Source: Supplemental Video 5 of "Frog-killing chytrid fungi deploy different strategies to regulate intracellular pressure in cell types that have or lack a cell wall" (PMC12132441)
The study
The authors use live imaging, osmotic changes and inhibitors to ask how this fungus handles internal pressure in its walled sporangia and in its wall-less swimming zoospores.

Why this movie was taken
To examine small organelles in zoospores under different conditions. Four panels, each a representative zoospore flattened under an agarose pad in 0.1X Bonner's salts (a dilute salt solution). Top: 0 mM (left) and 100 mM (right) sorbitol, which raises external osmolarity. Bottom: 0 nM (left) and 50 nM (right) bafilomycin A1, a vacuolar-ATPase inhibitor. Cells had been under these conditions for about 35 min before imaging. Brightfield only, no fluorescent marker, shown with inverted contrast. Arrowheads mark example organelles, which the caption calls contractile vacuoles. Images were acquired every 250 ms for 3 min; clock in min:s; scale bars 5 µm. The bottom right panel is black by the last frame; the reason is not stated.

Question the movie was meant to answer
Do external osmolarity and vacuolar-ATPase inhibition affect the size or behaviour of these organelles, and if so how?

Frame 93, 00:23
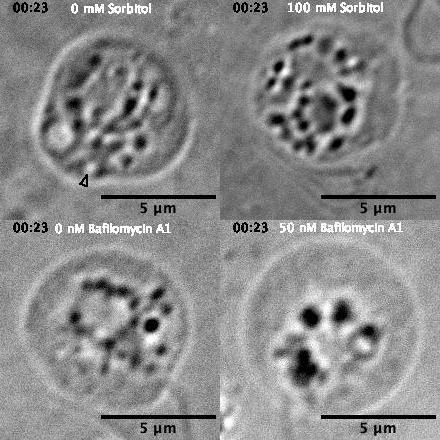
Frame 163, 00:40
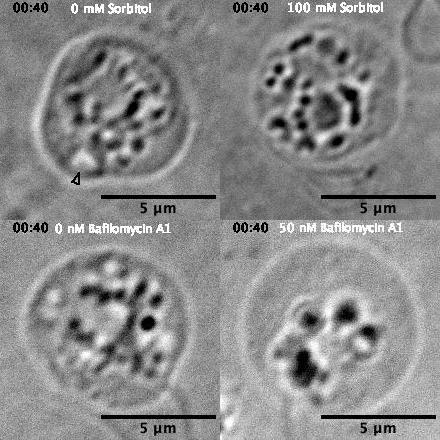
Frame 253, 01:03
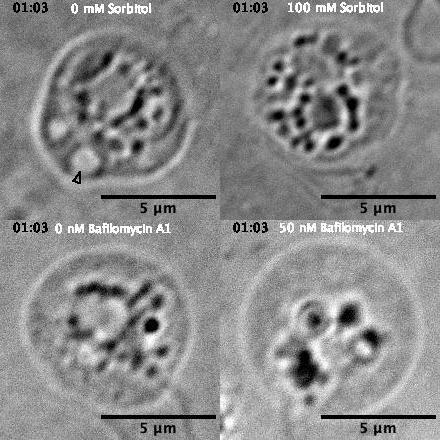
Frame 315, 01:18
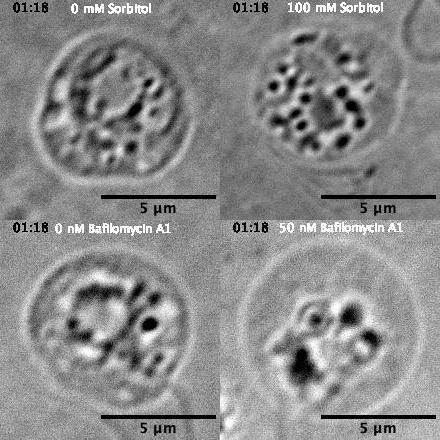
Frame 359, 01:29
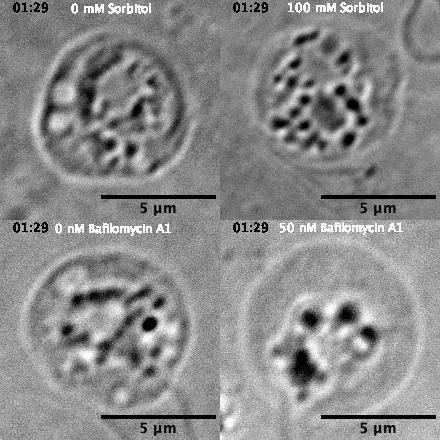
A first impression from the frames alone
Separate vacuoles repeatedly empty almost together, including across the cell. Seen: three vacuole pairs collapse within about half a second to one second of each other. The 01:45 pair lies on opposite flanks, so direct contact is unlikely to explain it. Dense bodies nearby stay sharp, which argues against a focus shift. Inference: a cell-wide signal such as calcium or membrane tension may bring ripe vacuoles to release. Against this, a third vacuole outlasted the 00:55 pair by several seconds, other discharges occur alone, and the earlier summary estimated that chance alone would give about one such pair.

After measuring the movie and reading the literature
Vacuoles emptying together is a movie-splice effect
Water-pumping vacuoles in one fungal spore seem to empty in pairs, but all three pairs straddle a jump that recurs every 5 seconds in this panel, where about 3 seconds of real time appear to be missing.

Zoospores of this fungus have no wall and resist swelling by filling small vacuoles with water and emptying them. The first reader saw pairs of vacuoles in one untreated cell vanish together, once on opposite flanks, and proposed a cell-wide trigger. No calcium or tension signal was imaged, and file timestamps are unavailable, so the decisive tests cannot be run here.

The losses are visible in 3 of 3 pairs. But 3 of 3 fall right after frames 81, 221 and 421, each on a multiple of 5 s. There the whole panel jumps, at 35 of 35 boundaries; the bafilomycin-treated panel jumps at 20 of 35; neither sorbitol panel does. The jump equals about 3 s of ordinary motion in both bafilomycin cells and about zero in three other recordings. It survives removal of image shift (2.75 and 2.67 s) and appears in regions without vacuoles. The treated cell hardly pumps, so emptying cannot cause its jump.

The simplest reading is that about 3 s are missing every 20 frames. Propidium iodide was added in the inhibitor experiments and imaged 'when applicable'; a periodic fluorescence image is a likely cause, but the Methods give no such schedule.

Area traces fit. Most of the vacuoles shrink for seconds before the boundary, and the cut removes the end; the third 00:55 vacuole, said to outlast the pair, vanishes at the next boundary, 01:00. Others jump up in size at boundaries, which a discharge signal would not do. Abrupt losses fall on boundaries in 7 of 7 (strict) or 10 of 11 (loose) cases, against 0 of 6 and 0 of 10 in the sorbitol control. Cutting 3 s from every 8 s of continuous movies creates false coincident endings, 0-2 and 0-5 per run, against 4 here.

In continuous recordings the sorbitol control shows no excess (3 pairs within 1 s, 4.2 expected). Video 3 shows 5 against 2.9, p=0.16, borderline at 0.5 s (p=0.05), with a triple ending near 39-40 s already plotted in Figure 2A; chance gives such a triple in roughly 5-30% of cases. The paper's 'largely asynchronously' stands.

Against my reading: loose tracking puts 15 of 26 endings at boundaries, above the 43% predicted (strict 7 of 14 fits); regional gap estimates vary; a slight change outside the cells shows some shift or focus change too. So emptying provoked by the interruption is not excluded. Timing in these two panels should be checked against file timestamps. The synchrony claim, for this cell, is best explained as an artefact.

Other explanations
1. True cell-wide trigger (calcium, tension), about 2%. For: 3 visible pairs, one across the cell; Video 3 cluster. Against: 3 of 3 sit on the 5 s jump; continuous sorbitol control shows no excess (3 pairs, 4.2 expected, p=0.79). No calcium or tension was imaged; untested.
2. Emptying evoked by the interruption (e.g. light), about 5%. For: loose tracking puts 15 of 26 endings at boundaries, about 43% expected from the gap; 4 boundaries hold two or more endings (1.4 expected; P of 3 or more = 0.14, P of 4 not computed). Against: strict tracking 7 of 14, as the gap predicts; tracks break falsely at jumps; shrinkage starts before the boundary; other vacuoles grow across it; the hardly pumping cell and vacuole-free regions jump too. Not excluded.
3. Refocus or stage jump without missing time, about 3% alone (probably a small addition). For: 0.77 px shift at boundaries, small change outside the cell. Against: removing the shift leaves 2.75 and 2.67 s; dense bodies stay sharp; vacuoles do not return.
4. Chance without any gap: enough for the sorbitol control and broadly for Video 3; here it acts together with the gap.
5. Compression or duplicate frames: no duplicates; sorbitol panels in the same file lack the jump.

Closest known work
PMC12132441 (opened, source preprint) and PMC12818911 (passages opened, its Current Biology version): both say vacuoles of these zoospores act largely asynchronously; my continuous-panel result agrees. Neither passage read reports coincident emptying or the 5 s discontinuity; what is left as new is only that technical caveat. Title and abstract opening only: PMC7262877 (Dictyostelium copine A, calcium-dependent protein, vacuole expulsion) and PMC9344532 (Dictyostelium vacuole exocytosis, PI(4,5)P2), on control of expulsion, with no synchrony of several vacuoles in the openings. Three searches found nothing on synchronous discharge in chytrid zoospores.

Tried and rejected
Single-pixel drop detector: too many hits, but it exposed the 5 s clustering. Light-driven sawtooth: correlation of within-block drift with the next step is -0.15 in the control, no stronger than -0.20 and -0.21 in sorbitol panels, but -0.32 in the treated cell, so a partial reset there is not excluded; the averaged-map correlation is about -0.8 to -0.9 in all panels and says nothing. Adding 2.9 s per boundary and testing against uniform times gave p<0.01 for pairs in the loose set (strict set p=0.13 at 1 s); that null ignores that endings inside one gap share one time, so I did not use it. Strict threshold finds only 4 tracks in Video 3. Pump rates: 9.07 per min in the bafilomycin-set control against 6 in the sorbitol set, ratio 1.5, near 7.9/5 = 1.58; rates may be inflated if 60 s was counted in frames, but SD is 6.02, so only a hint.

